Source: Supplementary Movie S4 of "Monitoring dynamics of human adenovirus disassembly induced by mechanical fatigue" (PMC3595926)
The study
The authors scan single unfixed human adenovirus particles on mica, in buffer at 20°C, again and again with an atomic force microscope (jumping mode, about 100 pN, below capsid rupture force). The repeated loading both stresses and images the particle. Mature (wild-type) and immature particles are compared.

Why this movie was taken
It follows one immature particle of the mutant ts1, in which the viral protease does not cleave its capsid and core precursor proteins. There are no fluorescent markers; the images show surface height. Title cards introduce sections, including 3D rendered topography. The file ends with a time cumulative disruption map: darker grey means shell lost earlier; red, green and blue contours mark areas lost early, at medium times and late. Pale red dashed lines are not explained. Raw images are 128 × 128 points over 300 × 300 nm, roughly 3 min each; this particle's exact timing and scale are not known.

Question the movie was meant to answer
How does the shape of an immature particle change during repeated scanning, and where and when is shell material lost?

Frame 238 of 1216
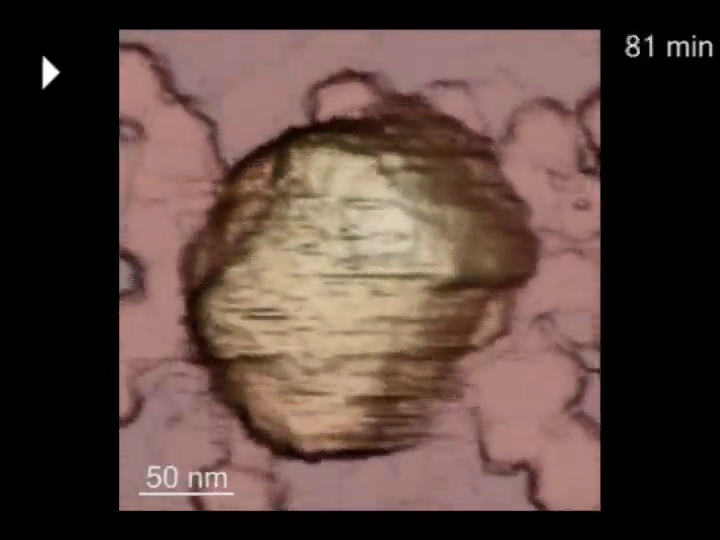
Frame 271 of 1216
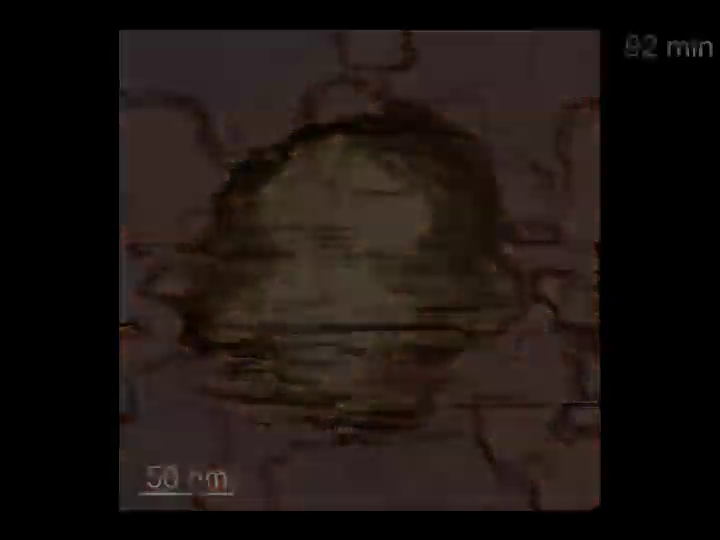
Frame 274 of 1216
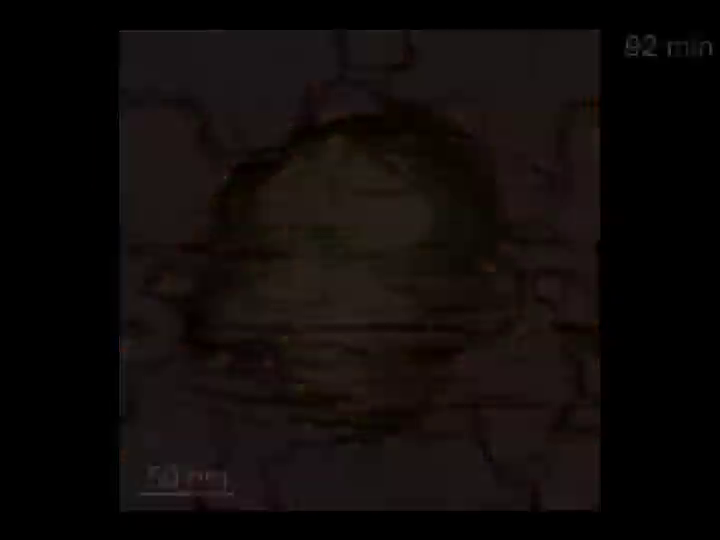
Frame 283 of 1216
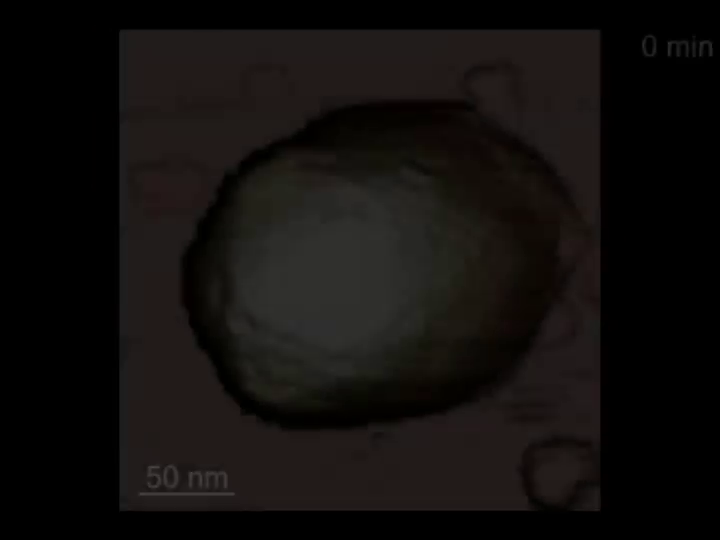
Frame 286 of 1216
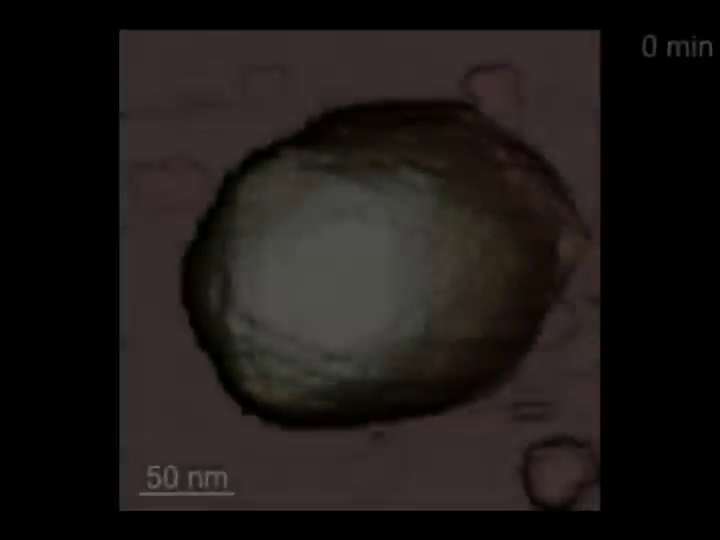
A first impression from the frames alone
The central facet seems to sink or deform before the map counts it as lost. Seen: at 64 min the topography (frame 213) already shows a broken plateau with two separate peaks and a ragged flank beside the first gap. The map at 64 min (frame 882) shows loss only at the three vertices. At 73 min (frame 595) the peak between the first and second vertices is gone, yet at 79 min (frame 914) the map still leaves most of the shell between those two vertices unmarked. Inference: part of the collapse may be subsidence or buckling of a still connected raft of hexons, with detachment several minutes later. That would make failure a two-step process (lose support, then shed) that a loss map alone would miss. Map thresholds, smoothing over several scans, or misalignment of drifting scans could also produce the delay.

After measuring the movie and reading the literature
Loss map runs late; sinking shell not shown
In this one movie of an immature virus breaking up under an AFM tip, the loss map matches the height images of several minutes earlier, so the delay most likely lies in how the map was made or timed; many spots do pass through a partly lowered stage, but the images cannot show whether that is sinking shell.

Two results come first because they limit the claim. The decisive test, raw height with the authors' own threshold, cannot be run. And the simplest refutation of sinking failed: the surface does not fall in one step. Of 69 patches on the facet, 44 spent three or more scans partly lowered and only 11 at most one.

The observation itself holds. With palette saturation as an uncalibrated height proxy, about 80% of the plateau had dropped moderately by 70 min, when the map had marked 24-30%; the map caught up at 84 min. Faint shading does not explain this, because the facet stays blank at 73-76 min after a contrast stretch. The two sections differ in size despite identical scale bars, so I registered them on the three vertex gaps.

The delay most likely comes from the map. The Methods derive it from the height images by subtraction and binarisation, so it should be predictable from the image of the same clock time. At 79 min it is not (AUC 0.73-0.77), yet the 67 min image predicts it at 0.94-0.96, in 4 of 4 registrations. Using absolute level or a three-scan median changes little. In the other immature movie the same test matches at or near the same clock, so the problem is shown for one particle only. Vertex losses, which involve no raft, are late in the map in 2 of 3 cases here and 3 of 3 in the other immature movie, but 0 of 3 in one mature movie.

Some results go against a simple clock error. The first vertex is on time, the lag grows to about four scans, and the delay shrinks to nothing at a deep cut-off, so a threshold probably contributes. In a second mature movie, crumbling labelled at 70 min is absent from the map at 79 (by eye).

The staged fall is seen; its cause is untested. A sunken but connected raft, piecemeal shell loss, core compaction, and a shifted height reference would all look alike in colour. Debris accumulates during the same minutes, which suits early shedding but does not identify its source. The paper reports a gentle fall of average height and a sharp 16 nm fall of maximum height in immature particles (Figs 2, 3), and proposes no subsidence. All five figures were viewed; the supplement was unavailable.

The nearest opened paper besides the source, PMC10081844, describes vertex loss followed by a volume fall within a few frames. What remains new is a caution that this movie's map times should not be read as detachment times. I give the two-step reading 15%.

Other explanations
1. Connected raft subsides, then detaches (about 15%). For: intermediate levels in 44 of 69 patches; patch by vertex 3 at 0.10-0.15 from 70 to 84 min. Against: it cannot by itself make the map disagree with same-clock topography; dark-debris fraction on mica rises over the same minutes (0.27 at 56, 0.44 at 62, 0.54 at 76, 0.71 at 84), though the debris source is unknown; the final level deepens late, making earlier levels look intermediate. Connection of the hexons is untested.
2. Threshold alone (about 15%). For: delay vanishes at a cut-off of 0.15-0.18. Against: bottom-left patch is at its final level at 70 min but marked at 81, and the same-clock mismatch.
3. Misregistration as sole cause (about 5%). Against: 4 of 4 registrations agree.
4. Shifted height reference: low grey mica patches at 67-70 min (5% of background, 0.6% at 73) may exaggerate the step at 70; the drop persists.
5. Invisible faint grey: excluded.

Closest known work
PMC3595926 (opened): source; same particle type and gradual average-height fall; does not discuss map lag or a sunken raft. PMC10081844 (opened, passages): Ad5 with and without protein V under AFM fatigue; pentons leave, then volume falls over a few frames; no ts1 or loss maps in the passages read. PMC13291355 (not opened): buckling in dehydrating MS2; different system. Left as new: only the timing caution for this movie's map.

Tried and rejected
My earlier statement that the height traces are mostly abrupt was wrong: a 69-patch grid shows mostly staged falls. Whole-image plateau mask dominated by mica, discarded. Fixed palette cut-offs in s4 gave delays of -3 to -29 min, replaced by the cut-off-free AUC test. WT s3 AUC was erratic (same-clock 0.44-0.94) and is not used as a control. Shoulder patches too shaded for a height reference. No nm conversion possible.

